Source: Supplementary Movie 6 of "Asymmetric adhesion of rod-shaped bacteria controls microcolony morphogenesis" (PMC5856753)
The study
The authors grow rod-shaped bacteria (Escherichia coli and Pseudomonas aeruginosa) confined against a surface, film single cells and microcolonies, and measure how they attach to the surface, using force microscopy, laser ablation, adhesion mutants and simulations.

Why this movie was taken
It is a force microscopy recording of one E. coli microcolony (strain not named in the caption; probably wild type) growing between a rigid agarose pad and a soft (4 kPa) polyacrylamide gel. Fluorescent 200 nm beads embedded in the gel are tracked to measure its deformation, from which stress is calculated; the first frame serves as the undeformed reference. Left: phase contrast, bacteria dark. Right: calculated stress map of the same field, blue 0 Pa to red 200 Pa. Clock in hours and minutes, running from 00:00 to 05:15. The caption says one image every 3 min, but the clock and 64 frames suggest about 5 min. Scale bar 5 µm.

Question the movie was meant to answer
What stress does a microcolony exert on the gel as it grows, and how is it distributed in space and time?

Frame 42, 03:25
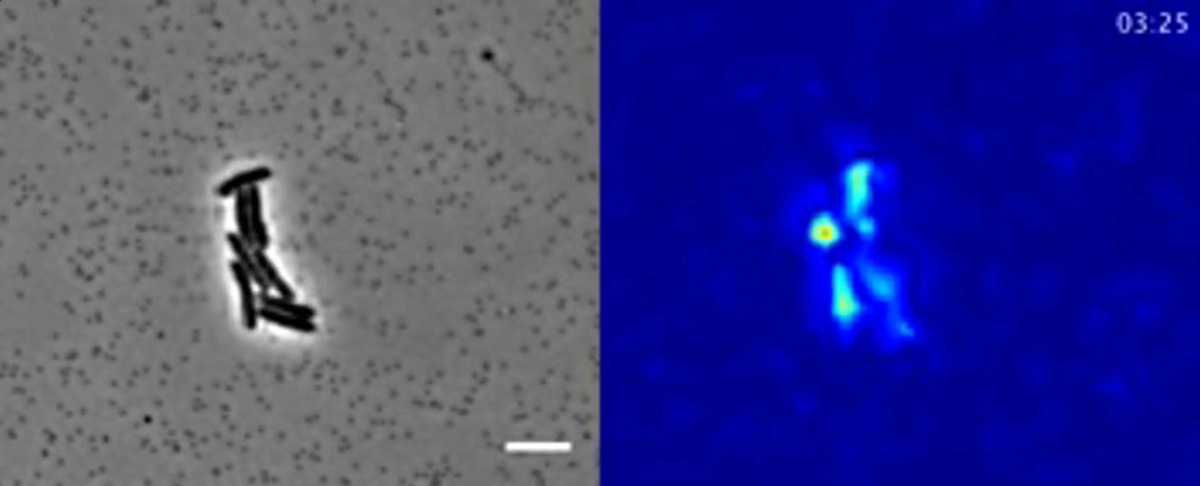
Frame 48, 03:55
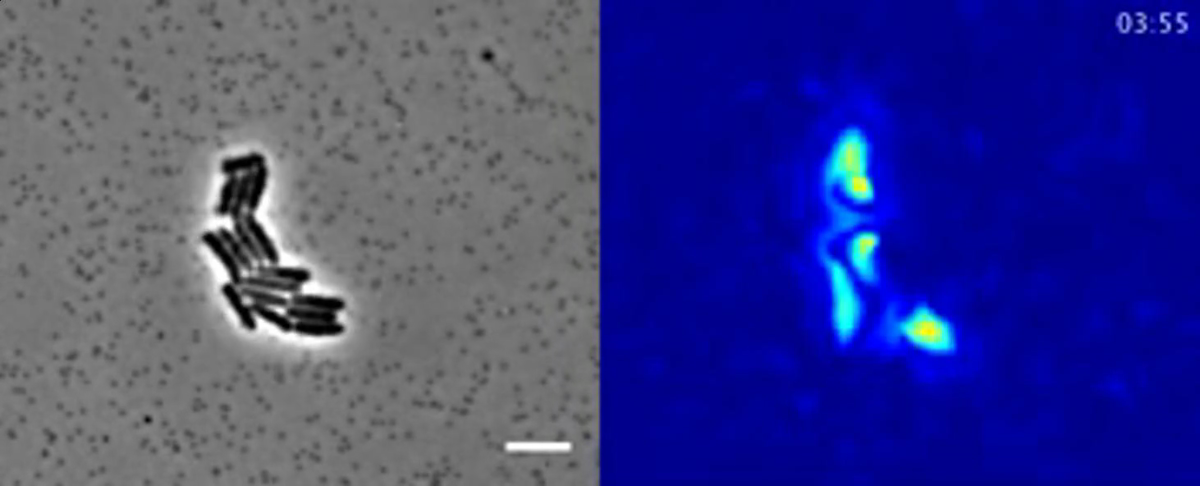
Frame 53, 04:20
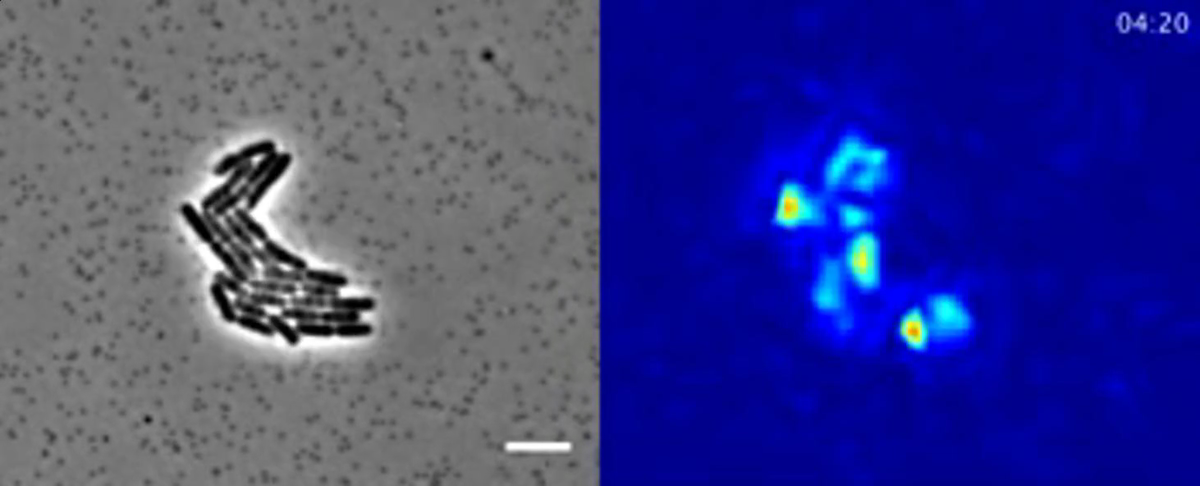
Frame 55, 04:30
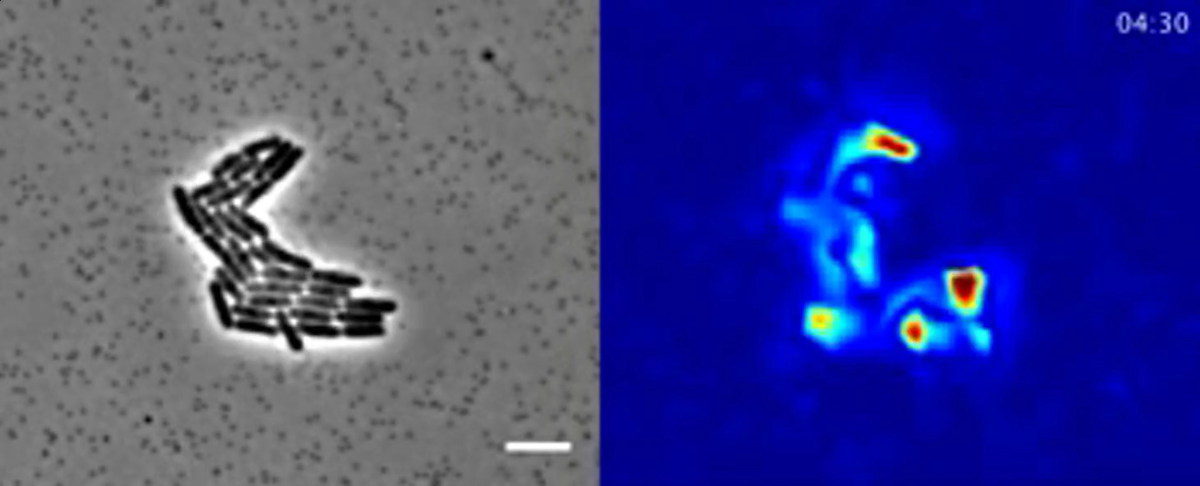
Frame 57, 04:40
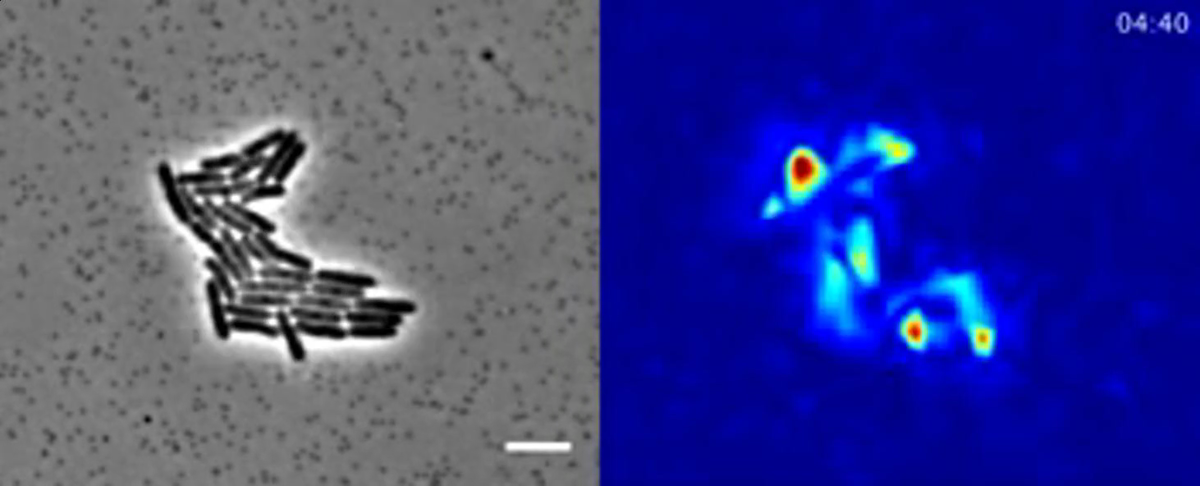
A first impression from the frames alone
Load returns to the same gel spots after leaving them, so the long-lived lower-right focus may be a reused site. Seen: the focus called 'older' from 04:05 lies within roughly 0.5 µm of where a focus stood at 03:00 (about 110 Pa) and again at 03:35 (about 140 Pa). Between those times the load was weak there or lay more than 1 µm away. A second spot, under the early lower-right pole, holds a focus from 01:45 to 02:50 and is loaded again near 03:15, after that file buckled. Foci tend to sit still and then jump rather than drift with the cells. Inference: some gel sites may be intrinsically sticky, or hold adhesive material or surface appendages left by earlier cells, and grip whichever cell passes. This is not in the notes, which date the site from 04:05. The main alternative is that foci can appear only where a bead reports well.

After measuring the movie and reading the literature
Recurring stress spots sit near tracer dots
In one recording, stress under a growing bacterial colony does return to the same gel spots, but stress peaks lie much closer than chance to dots, probably tracer beads, already in the gel, so the repeats are better read as limited measurement points than as sticky patches left by earlier cells.

What could not be tested comes first: the fluorescent bead images and raw displacements are not available, so the identity of the dots used below is inferred, and no second stress recording exists among the movies.

A growing colony of E. coli pulls on a soft gel, and load does come back to places it left. At the lower-right site A stress was 102 Pa at 03:00, fell to 3-37 Pa for 25 minutes, and returned to 96-133 Pa, with peaks agreeing to about 0.2 µm. That is one return. From 03:30 the site never unloaded, contrary to the reader, who thought it weak or shifted at 03:45-04:00. Site B weakened to 31 Pa and reloaded from 03:05.

The inference of sticky or conditioned gel is not supported. Dots visible before growth lie 1.0 pixel from A and 2.8 from B, at 12.5 pixels per µm. Across the recording, 62 of 124 focus episodes lie within 4 pixels of a dot, where about 10% are expected; where the founder cell hid no dots, 90 of 112 lie within 0.5 µm, leaving 22 unexplained. Synthetic forces sampled only at these dots gave peaks 0.19 µm from a dot against 0.75 by chance, and a smoothly sliding force gave peaks that jumped among these same sites, with some stray peaks.

Why A returned is fairly clear: the pole drew back off the dot and regrew over it, and A was loaded in 23 of 23 covered frames and 0 of 41 uncovered. This does not generalise. Only 315 of 818 covered dot-frames were loaded, and in 12 of 16 gap-and-return events the dot was not mostly uncovered, so cells overhead must also lose and regain grip, as the authors describe for poles.

Recurrence exceeds uniform placement (30 against 16.2). Against nulls limited to dots, one of four comparisons is nominally high (p=0.035) and three are not (p=0.26 to 0.87). The test finds strong implanted stickiness in 90-100% of runs globally, but moderate or local cases often escape. So strong site memory is disfavoured, moderate memory is untested, and gripping of the beads themselves is not excluded.

The paper interpolates bead displacements on a 510 nm lattice and does not report site reuse in the text and figures I read. Poor accuracy at this bead density is known (PMC5292691; PMC10719052). What is left is a caution for this recording: focus positions and jumps should not be read more finely than the dot spacing, about 1 µm.

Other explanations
1. Adhesive residue or appendages left by earlier cells (about 5%). For: returns at A and B are real; one of four dot-limited tests is nominally high (p=0.035). Against: peaks follow dots that predate the cells; no consistent excess recurrence. Not excluded at moderate strength (power 20-58% for 5-fold).

2. Sticky gel sites unrelated to beads (about 3%). Against: dot coincidence, 90 of 112 episodes within 0.5 µm. For: 22 of 112 are not explained by a detected dot.

3. Beads are physical anchors (about 7%). For: predicts the same coincidence; load differs strongly among dots (A 23 of 23 covered frames, 10 of 63 dots never above 60 Pa). Against: sampling alone reproduces pinning; load is unrelated to dot isolation (rho 0.01). Cannot be separated here.

4. Noise, drift or display fault (about 1%): peaks far above background, drift at most about 0.35 px.

5. Detachment and re-attachment of cells overhead: not an exclusive rival but probably a necessary part, since 12 of 16 gaps were not mostly uncovered. The authors report pole detachment and re-attachment.

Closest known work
Nearest opened: PMC5292691 (passages). Same: simulations show traction at small adhesions depends on marker density and on markers close to the adhesion, with poor accuracy at 0.33-1 bead/µm², the density range found here (0.34). Differs: animal focal adhesions, no repeat loading in time.

PMC10719052 (passages). Same: calls 0.4 bead/µm² low density, and says bead-position influence must be minimised. Differs: other cells and algorithm.

PMC5856753 (source, passages). Same recording; reports dynamic foci and re-attachment, not site recurrence or bead pinning.

Psl trails (Zhao 2013; seen only as a citation in PMC8131028, search hit in a check, not opened): a lead for the residue idea.

Left as new: only the demonstration, in this one recording, that focus positions are tied to dots. It is a method limit, not new biology.

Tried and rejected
Drift and colour-map error do not explain the sites. A first peak-to-bead script printed nothing and was replaced by a check. My first reading, that dots light up whenever covered, holds at A but failed as a general rule (315 of 818 covered dot-frames, 4 of 16 gaps uncovered) and is withdrawn. The first dot null (30 observed, 40.1 expected) used tighter scatter than the data, so it was too strict; the matched null and power test replace it. Dot isolation does not predict load. Background maxima outside the colony also sit nearer dots than chance (5.7 against 9.5 px, p=0.01, n=22), supporting bead pinning without cells. Simulated foci in Movie 8 drift little too, so stationarity does not discriminate. In the synthetic test, true-position error was 1.0-2.2 µm and stray peaks occurred; my regularisation units may differ from the authors', so only pinning is used.

